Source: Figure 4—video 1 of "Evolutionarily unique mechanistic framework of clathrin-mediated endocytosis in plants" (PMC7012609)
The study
The authors use electron microscopy and live imaging of Arabidopsis thaliana roots and hypocotyls to characterise clathrin-mediated endocytosis, and test what part the actin cytoskeleton plays in it and in later trafficking.

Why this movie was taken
It belongs to the part on actin and the early endosome/trans-Golgi network (EE/TGN). It shows epidermal cells of the hypocotyl (3-day-old, dark-grown seedlings) expressing ABD2-GFP, which labels actin filaments, and CLC2-mKO, a clathrin light chain. CLC2 marks both small clathrin foci at the plasma membrane and larger EE/TGN structures. No drug treatment is mentioned for this movie. It is a single merged panel; the colours are not stated, but green is presumably ABD2-GFP and red/orange CLC2-mKO. Imaging is dual-channel TIRF, which lights only a thin layer (about 100 nm) near the cell surface. The printed clock is in seconds and runs from 0.0 to 99.5, apparently 0.5 s per distinct frame; some frames are repeats. Scale bar 2 µm.

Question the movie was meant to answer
How do the larger CLC2-labelled structures behave over time, and how does their position relate to the actin filaments?

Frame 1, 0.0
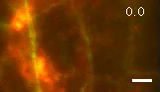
The cortex of a hypocotyl epidermal cell carries two clathrin populations. At the plasma membrane, clathrin coats bend small patches inward into endocytic vesicles; deeper in, the early endosome/trans-Golgi network (EE/TGN) receives that cargo, sorts it, and buds clathrin-coated vesicles of its own. CLC2-mKO marks both, so size and mobility have to tell them apart. In plant cells generally, actin filaments are bundled into cables along which myosins drive organelle movement and streaming, while turgor presses the thin cytoplasm against the wall. The movie asks whether EE/TGN bodies follow this actin network, which ABD2-GFP reveals.

At the start, one strong actin cable, probably a bundle, spans the imaged cortex, with a fainter curved one beside it and weaker strands beyond. Two CLC2 accumulations, each roughly 1–2 µm across, lie directly against the strong cable, far larger than single endocytic pits, so they are probably EE/TGN bodies or clusters of them. Diffuse CLC2 signal around them probably comes from cytosolic clathrin or membranes slightly deeper than the evanescent field. Only a few faint small foci, candidate endocytic sites, are discernible elsewhere. Contact with the cable suggests tethering or transport, but one frame cannot separate either from chance crowding; coordinated movement would be stronger evidence.

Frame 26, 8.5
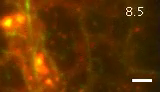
The EE/TGN bodies and the actin network rearrange within seconds, but not in lockstep. The upper CLC2 accumulation proves to be at least two bodies. The outer one moves about 1 µm away from the strong cable, half of that in the first 1.5 s, then slows, while its partner, once resolved, shifts only about 0.4 µm the same way. The outer body heads toward a faint side strand, so myosin-driven transfer between tracks is possible, though cytoplasmic flow could also carry it. The lower large body shifts little, perhaps tethered.

Meanwhile the strong cable weakens and splays along its middle, and an oblique strand becomes distinct beside the lower body by 5.5 s, then dims. Filament severing and rebundling could do this, as could cables swinging in or out of the evanescent field. The lower body's persistence as the cable fades argues against its needing that dense bundle to stay put.

More small CLC2 foci are now discernible than first noted; one far from the cable barely moves, as expected of a membrane-anchored endocytic site.

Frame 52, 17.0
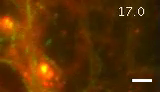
The EE/TGN bodies now move on separate courses, which argues against one bulk current or sample drift carrying them. The upper pair travels away from the strong cable about 1.3 µm apart, until the leading body leaves the imaged field. The inner partner follows by about 1.2 µm, so the two are probably linked or share a track. By 15.5–17.0 s an actin strand extends from the follower, possibly such a track.

The lower body is not firmly tethered either: it shifts about 1 µm along the cable between 9.5 and 14.0 s, then pauses, its two lobes packing closer. Such run-and-pause motion fits intermittent myosin engagement, though a moving cable or local flow could also drag it.

A small actin loop, faint by 5.5 s, sharpens away from these bodies without a large CLC2 accumulation, perhaps around another organelle. One small CLC2 focus near the lower body holds position within about 0.1 µm, as expected of an endocytic site. The distant focus does not: it jumps about 0.4 µm between 10.0 and 11.0 s and later wanders back, so it may be a mobile vesicle.

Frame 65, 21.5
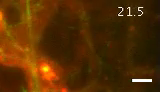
The follower EE/TGN body keeps moving away from the strong cable until it lies at the edge of the imaged field, and an actin strand now ties the two together. The short ABD2-GFP strand trailing from the body turns oblique and meets the cable by 18.5 s, is nearly straight by 19.5 s, and persists at 21.5 s with a fine cross-link to the cable. The body shifts about 0.6 µm by 19.0 s; after that the field edge cuts it off and its progress cannot be followed. This strengthens the idea of a shared track, yet myosin hauling the body along the strand and the body drawing a filament behind it would look alike.

The lower body barely shifts, still paused beside the cable. The small lobes below it give way to a compact CLC2 body about 2 µm off, perhaps one that detached, but focus is lost at 20.0–20.5 s, so its identity is uncertain and the small foci fading then is not clathrin uncoating.

The distant small focus shifts again, by 0.2–0.3 µm within 0.5 s, so not every small spot is a fixed endocytic site.

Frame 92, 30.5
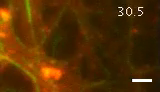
The EE/TGN bodies and actin rearrange differently again: one body reverses course, the other pivots. Between 24.5 and 27.5 s a large CLC2 body, probably the follower, moves about 0.5 µm back into the imaged field, then stops. Its return argues against steady one-way hauling; motor switching, strand movement or local backflow could all reverse it. The strand from the cable looks broken around 26–27.5 s, but by 28.5 s it runs along the body's flank and past it. That fits a track lying beside the body better than a filament dragged behind.

The lower body's outer lobe swings about 0.8 µm while its brighter lobe shifts far less, as if partly anchored. The compact body below it is gone by 24.5 s, its fate unknown.

Actin shifts too: the strong cable's lower stretch gives way to a sharp curved bundle, while a fine oblique strand converges near the lower body. The distant small focus shifts about 0.3 µm by 24.5 s, then holds, so it is at least confined.

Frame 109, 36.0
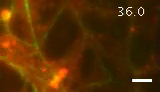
The lower EE/TGN body continues to move in bursts: it pivots from lying across to oblique and shifts about 0.5 µm, mostly between 31.5 and 32.5 s, then moves little. A small CLC2 focus is left where its flank had been and stays put to 36.0 s. It could be a fragment detached at an anchor point, or a plasma-membrane endocytic site unmasked as the body moved.

Actin does not move with the body: the curved bundle shifts the other way, so sample drift or simple carriage by that bundle is unlikely. Meanwhile the strong cable becomes clearer along its lower stretch and meets two side strands at a node, plain by 35.0 s, reaching toward the lower body. New bundling, or strands swinging into the evanescent field, would look alike.

The upper body holds nearly still with actin along its flank, while a smaller CLC2 body below it travels nearly 1 µm away, mostly before 34.0 s. Such independent courses fit individually engaged motors, though local flow remains possible.

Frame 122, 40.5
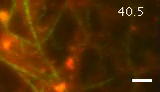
The lower EE/TGN body divides its clathrin between two bodies that go separate ways. Its lobes stay in contact through 36.5 s, but by 37.5 s a gap separates them. The upper lobe moves about 1 µm, mostly by 39.0 s, then pauses. The lower one moves more gradually the opposite way, leaving them roughly 2.5 µm apart. These could be two TGN bodies that had been associated, or one that underwent fission; TIRF cannot show whether membrane joined them.

Actin may contribute differently to each. The strong cable's lower stretch becomes continuous by 39.0 s and ends beside the lower lobe, which could be riding or anchored there. The departing lobe has no clear strand alongside it, so flow, or thin filaments too faint to resolve, could carry it. The curved bundle meanwhile splays into two strands.

The small focus left behind earlier stays in place as these bodies depart, then dims from 39.5 s. That favours a membrane endocytic site, dimming perhaps through uncoating, but a defocused anchored fragment remains possible.

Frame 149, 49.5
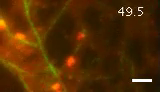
Two EE/TGN bodies meet on an actin strand and pack together, while a third enters behind them along the same strand, which looks more like motor-driven traffic than drift. The upper body travels about 2.6 µm, faster after 44.5 s, along the strand that bends toward the strong cable, while its neighbour first stays near place, then shifts in beside it. They touch by 47.0 s, and by 49.5 s only one sharp body remains where they met; the other may overlap it or have sunk from the evanescent field. At 49.0 s another body appears at the field edge about 2 µm back along the strand, while the pair is still in place, and moves inward. It is therefore a newcomer. The strand also shifts, so it may partly carry these bodies.

The lobe that departed earlier stays parked. A smaller CLC2 body beyond it moves about 0.9 µm away, then slows after 46.5 s, and a fine actin strand becomes visible between them. Thin filaments below detection may therefore have been present earlier. The other lobe stays near the cable's end.

The distant small focus shifts about 0.5 µm from 40.5 to 42.5 s and is lost by 43.0 s, which suits a departing vesicle better than coat loss at a fixed site. The focus left behind by the lower body holds its place until 47.5 s before fading, as a membrane endocytic site would.

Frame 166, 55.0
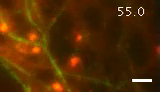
The EE/TGN bodies repeat start-and-stop travel along the same actin strand, so this route looks like a recurring track. The packed bodies resolve again: CLC2 signal lengthens toward the junction with the cable at 50.0 s, and by 50.5 s a smaller body stands beside the larger one. It is either one of the pair separating or a body rising into the evanescent field. It covers about 1 µm to the junction by 51.5 s, where it is faint, then a brighter body sits just past the junction from 52.5 s, probably the same one. The larger body waits until after 52.0 s, then moves about 1 µm the same way and stops. The two end on opposite sides of the strand, suggesting stalling at the junction. The newcomer behind advances only about 0.7 µm. Their staggered starts argue against shared flow or the strand simply carrying them all.

The strand between the parked lobe and its smaller neighbour fades, yet both shift only about 0.3 µm, so a visible filament is not needed to hold them. Actin meanwhile remodels: the cable's upper stretch splits and thins above the junction, and a fine strand about 5 µm long becomes clear from its lower stretch, through bundling or entry into the TIRF field.

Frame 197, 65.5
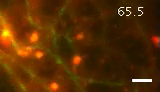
Most EE/TGN bodies pause while the actin network sweeps past them, so actin contact at one moment does not mean firm attachment. The strong cable's lower stretch swings sideways by over 1 µm, mostly after 60.0 s, carrying its side-strand junction along. The body beside its lower end shifts only about 0.3 µm, widening the gap from roughly 1 to over 2 µm. This weakens my suggestion that the cable anchored it.

At the upper junction, one body holds nearly still while the other creeps about 0.6 µm as the cable moves away. Stalling at that junction therefore cannot explain the continued pause. Cytoplasmic crowding, other tethers or unresolved filaments could hold them.

Traffic does continue on the side strand. Faint CLC2 patches below it sharpen by 58.5 s, and CLC2 signal farther back stretches along the strand from about 61 s. Between 63.0 and 64.5 s a body advances roughly 1.7 µm along it into these patches, which become a brighter curved cluster as the strand sags toward them. Delivery along the strand thus contributes to the gathering, although some patches may also rise into the evanescent field. Above the junction, actin splays and bends into an open loop, probably through cable sliding and rebundling.

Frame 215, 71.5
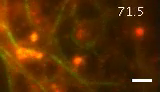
A second TGN body is delivered along the strand into the curved CLC2 cluster, so repeated transport, not merely entry into the evanescent field, builds the cluster. It covers about 1.3 µm by 66.5 s, then decelerates as it joins. The actin strand remains behind it, which fits myosin-driven transport better than a filament being carried along. Strong ABD2-GFP overlap on the body fades after 67.5 s; it could be dense actin or signal bleed-through. By 71.5 s the cluster reaches the compact body beside the junction. They look continuous, but TIRF cannot distinguish clustering from membrane fusion.

Another CLC2 body, at the far edge since about 53 s, drifts inward about 1.8 µm at roughly 0.4 µm/s, then stops after 70.0 s. A faint, roughly parallel actin strand lies within about 0.5 µm of its path, so slow transport along actin is possible, though flow could also carry it. The body near the cable's lower end, almost stationary for some 20 s, stretches away and leaves by 71.5 s, with only a small CLC2 focus remaining. The parked lobe stays put, while an actin arc forms around its smaller neighbour, which becomes diffuse by 71.5 s. Since the lobe stays sharp, that neighbour probably sinks deeper or disperses.

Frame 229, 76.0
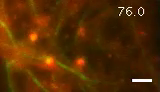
The clustered TGN bodies loosen and move on along the actin strand. By 73.0 s the continuous CLC2 mass resolves into an elongated body and a compact one, so at least part of it was clustering rather than complete fusion. The trailing body then closes on the compact one, and only one distinct body remains by 75.0 s. They may overlap or merge, or the trailing body may leave focus as diffuse CLC2 signal spreads behind. The compact body pauses, then advances about 0.7 µm after 74.5 s, its leading side against the strand, as intermittent motor engagement predicts.

The distant body holds until 72.0 s, then becomes a roughly 2 µm streak by 73.0 s and breaks into faint foci. Tubulation, fragmentation or rapid movement during exposure could do this. The streak lies in line with a faint actin strand already visible beside the resting body from about 70 s, so the membrane may be drawn out along that track.

The parked lobe barely shifts. Its neighbour becomes compact again as the actin arc opens, favouring depth change over dispersal.

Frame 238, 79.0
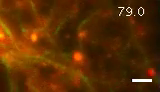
A TGN body makes the movie's clearest sustained run along actin so far: the compact body travels about 2.4 µm down the strand from 76.0 to 78.5 s, at roughly 1 µm/s. ABD2-GFP remains visible ahead of and behind it for most of the run, so it probably moves along the strand by myosin rather than being dragged with it. It slows briefly around 77.5 s, then dims and is only a diffuse patch by 79.0 s. Nearby bodies stay sharp, so it probably sinks out of the evanescent field, although dispersal is possible.

The body above the strand barely moves, which argues against a broad current. The long-parked lobe shifts about 0.5 µm away from the strand, mostly after 78.0 s, as the traveller passes close by. Local flow or displacement of crowded cytoplasm could nudge it, as could a faint filament. Other CLC2 bodies appear beside the strong cable by 78.5 s and at the far edge by 79.0 s, so traffic continues to replenish this cortex.

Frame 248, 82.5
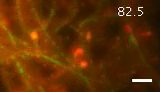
TGN traffic here is both long-range and local. A body entering from the far edge probably covers about 5 µm in a fast-slow-fast run: about 1.5 µm in the first 0.5 s, roughly 0.8 µm/s through 81.5 s, then about 2 µm more by 82.5 s. It starts beside a faint actin strand, swings up to about 1 µm off it, then rejoins it. Its peak near 3 µm/s matches the mean of a myosin-carrying compartment in tobacco leaves, where Golgi average about 1 µm/s (PMC4591342); local streaming could contribute. The body's own spot in the ABD2 channel trails it, by about 1 µm in the fastest step. That is probably CLC2 bleed-through into a channel recorded slightly earlier, not an actin tail.

A body appears at 79.5 s about 1 µm from where the earlier traveller dimmed. It is probably that traveller resurfacing, favouring depth change over dispersal. It closes to about 1.0 µm from the parked lobe by 81.0 s, and the two swing around each other by roughly 150°, so by 82.5 s the lobe lies nearer the main strand and the newcomer beyond it, about 1.5 µm apart. Both peaks stay distinct throughout, arguing against complete fusion. Opposed motor pulls, a tether between them or a local swirl could turn them; exchange of material cannot be excluded. The body above the main strand stays put, so no shared current moves everything.

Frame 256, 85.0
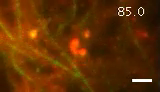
The two EE/TGN bodies that swung around each other stay associated and move as a unit, so they are probably physically linked, not just passing. By 83.5 s the upper body has lengthened and CLC2 signal bridges the gap, giving a continuous curved structure, while the two remain about 1.4 µm apart. It could be a shared or tubulating membrane, or two bodies pressed together; TIRF cannot tell.

The pair creeps until about 84.0 s, then moves away from the main actin strand at roughly 0.8 µm/s, about 1 µm overall. The compact body nearby and the one above the strand shift much less, which argues against drift or broad flow. Meanwhile the strand straightens, and a finer one converges on it just below the pair. Neither clearly runs along the pair's path, so undetected filaments or very local flow could move it.

The far traveller runs on: by 83.0 s a CLC2 body, probably the same one, lies over 2 µm farther along the line of its actin strand, at the field edge, implying more than 4 µm/s. It is gone by 83.5 s, having probably left the field. The strand stays in place behind it, as a track used for transport would.

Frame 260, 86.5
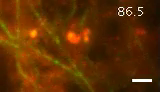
The EE/TGN bodies swap partners: the small lobe leaves its larger companion and joins the compact body nearby. The two are still bridged by CLC2 signal at 85.5 s, but by 86.0 s a narrow gap divides them, and by 86.5 s the lobe abuts the compact body. My reading of a physically linked unit therefore holds only briefly; any link was weak, or membrane was passed on by fission. TIRF cannot tell adhesion from fusion at this spacing.

The lobe travels about 1.3 µm in 1.5 s, fastest around 85.5–86.0 s, while the larger body shifts less and rounds up from its elongated form. Both approach a faint actin strand already visible beyond them, so it may guide or capture them, though no filament is resolved along their whole path. The body above the main strand and the compact target barely move, which argues against broad flow. Meanwhile the finer converging strand, continuous at 86.0 s, loses its middle by 86.5 s, through severing or leaving the evanescent field.

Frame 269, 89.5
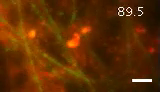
The EE/TGN bodies rotate about one another as a loosely joined chain, so they probably share contacts yet are pulled differently. The two CLC2 structures change little until 88.0 s. By 88.5 s they touch, then swing oblique: the lobed body shifts about 0.7 µm toward the main actin strand while its neighbour moves a similar distance away. Only a narrow constriction or gap remains between them at 89.5 s. Opposite displacements rule out uniform drift, but motors, a swirling local flow or membrane tension could turn them.

The finer converging strand is continuous again by 88.0 s, which favours my depth-change reading over severing, and it runs close to the lobed body as it pivots. Conversely, the faint strand beyond the neighbour fades by 88.5 s without releasing it, so capture there looks less likely.

At the far edge a small CLC2 body travels inward at about 0.6 µm/s toward a faint actin strand, while the larger body nearby holds still, again suggesting selective transport.

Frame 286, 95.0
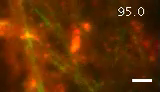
The EE/TGN bodies near the centre mostly stay together but turn and straighten, so their contacts persist while their arrangement remains flexible. The lobed body holds until about 92.0 s, then becomes steeper and by 95.0 s is a nearly upright rod about 2.4 µm long; its neighbour shifts only about 0.3 µm. The finer actin strand beside it becomes more continuous through 93.0 s as the main strand spreads and weakens, so local actin pull or crowding could align it. Focus is lost at 94.0 s, so the later fragmented actin need not mean depolymerisation.

The strong cable swings roughly 0.7 µm toward the long-stationary body above the main strand, which by 95.0 s extends about 1.8 µm across it. Cable contact may stretch that body, or a second body may have joined it. Along the cable's lower stretch, another CLC2 body advances about 0.8 µm by 93.0 s, then pauses, fitting intermittent motor engagement. The small far-edge body stops moving inward and backs off slightly.

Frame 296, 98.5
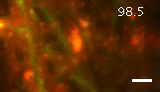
The central EE/TGN bodies hold their association while turning again, so their contact is durable but flexible. The rod swings its lower end by about 0.4 µm to lean the other way, and its compact neighbour shifts a similar distance. The finer actin strand, continuous again by 98.5 s, reaches the rod's lower flank, so the earlier fragmentation was probably defocus or depth change rather than filament loss.

The body stretched across the strong cable narrows by 96.0 s and is nearly gone by 97.5 s, although the cable persists. A separate body leaving, or membrane sinking from the evanescent field, would fit; brief defocus at 96.5 s hides the transition. Along the lower cable, the paused CLC2 body moves almost 1 µm, mostly after 96.0 s, again suggesting intermittent transport.

At the far edge, scattered CLC2 signal gives way to a roughly 1.4 µm streak at 97.5 s, then a diffuse cluster, so rapid movement and tubulation remain indistinguishable. A small focus between cable and rod stays put, like an endocytic site.

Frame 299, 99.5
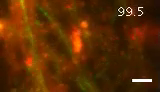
A TGN body now makes a burst along the strong actin cable, a clear example of the stop-and-go transport seen throughout. The CLC2 body beside the cable's lower stretch moves about 0.3 µm by 99.0 s, then roughly 1 µm in the next 0.5 s, or about 2 µm/s, becoming more compact. The cable shifts only slightly sideways, so its swinging cannot account for this lengthwise run. Myosin engagement is the likeliest driver, though cable sliding or local streaming remains possible.

The central rod and its compact neighbour barely move, although the finer actin strand still reaches the rod's flank: actin contact alone does not commit a body to transport. The far-edge cluster becomes more diffuse, probably dispersing or sinking deeper. The small focus between cable and rod stays fixed as the traveller runs, supporting a membrane-anchored endocytic site.

Overall, large CLC2 bodies often travel along actin, but pause, regroup and sometimes move without a resolved filament. The movie shows association; proving dependence would require perturbing actin.

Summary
In these hypocotyl cells, the EE/TGN sorts endocytic cargo while the cortical actin network, along which myosins are known to move organelles, keeps reorganising. At 0.0 s, large CLC2-mKO bodies, probably EE/TGN, lay against a strong ABD2-GFP cable. They then moved on separate courses with runs, pauses and at least one apparent reversal, arguing against simple drift. One lobed body split into two that moved apart (36.5–40.5 s). Bodies travelled repeatedly along one actin strand (40.5–55.0 s); more were delivered along it into a cluster (63.0–66.5 s), which loosened after 71.5 s. One ran about 2.4 µm down the strand at roughly 1 µm/s (76.0–78.5 s), and another crossed the far side in bursts of 3–4 µm/s (79.0–83.0 s). Two bodies swung around each other without merging (80.0–82.5 s), then moved together and exchanged partners (83.5–86.5 s); associated bodies kept turning to the end. A last burst followed the strong cable (99.0–99.5 s). Actin cables swung, splayed and rebundled throughout, sometimes without moving nearby bodies. Some small CLC2 foci stayed fixed for about 15 s, as expected of endocytic sites, while one distant focus wandered before vanishing by 43.0 s.

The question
The movie answers this partly. Large CLC2 bodies are highly dynamic: they pause, run at about 1–2 µm/s with brief bursts to 3–4 µm/s, cluster and separate. Many lie beside actin or move along it, most clearly at 63.0–66.5, 76.0–78.5 and 99.0–99.5 s. Association is not constant: the lobe departing at 37.5–39.0 s had no resolved strand, bodies stayed put as the cable swung away (60.0–65.5 s), and the central rod barely moved despite actin contact (98.5–99.5 s). Faint filaments, focus lapses and uncertain identities limit tracking. A moving body's spot in the ABD2 channel trails it, probably bleed-through with the channels taken in turn, so overlap on a body is not evidence of actin on it. This movie alone cannot show that actin is required or separate myosin transport from streaming. A companion movie of the study supports a requirement: typical Golgi displacement over about 5 s is near 1.3 µm in mock-treated cells but about 0.1 µm after latrunculin B, with EE/TGN likewise slowed and aggregated.

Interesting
1. EE/TGN bodies repeatedly joined and separated (36.5–40.5, 71.5–73.0, 80.0–86.5 s). This could mean tethering, or fusion and fission that exchange cargo. In root cells, CLC2-mKO leaves Golgi-associated TGN together with newly released independent TGN (PMC7997971), so some separations could be such releases. Contact is moderately certain; membrane continuity is unknown. Photoconverting a TGN membrane marker in one body, with a Golgi marker and fast volumetric imaging, would test this.

2. Bodies stayed parked while actin moved away (60.0–65.5 s) or despite contact with it (98.5–99.5 s). Something else, such as ER contacts, microtubules or crowded cytoplasm, may hold them. The pauses are fairly certain, their cause speculative. ER and microtubule markers, oryzalin and myosin mutants could separate these options.

3. A far-edge body became a streak of about 2 µm in line with a faint actin strand, then faint foci (72.0–73.5 s); a similar streak appeared at 97.5 s. This could be tubulation along actin, or fragmentation like that seen when independent TGN breaks into small clathrin-bearing structures in root cells (PMC7997971). Confidence is low because rapid movement during exposure would look alike. Shorter exposures with a TGN membrane marker and cargo would test it.

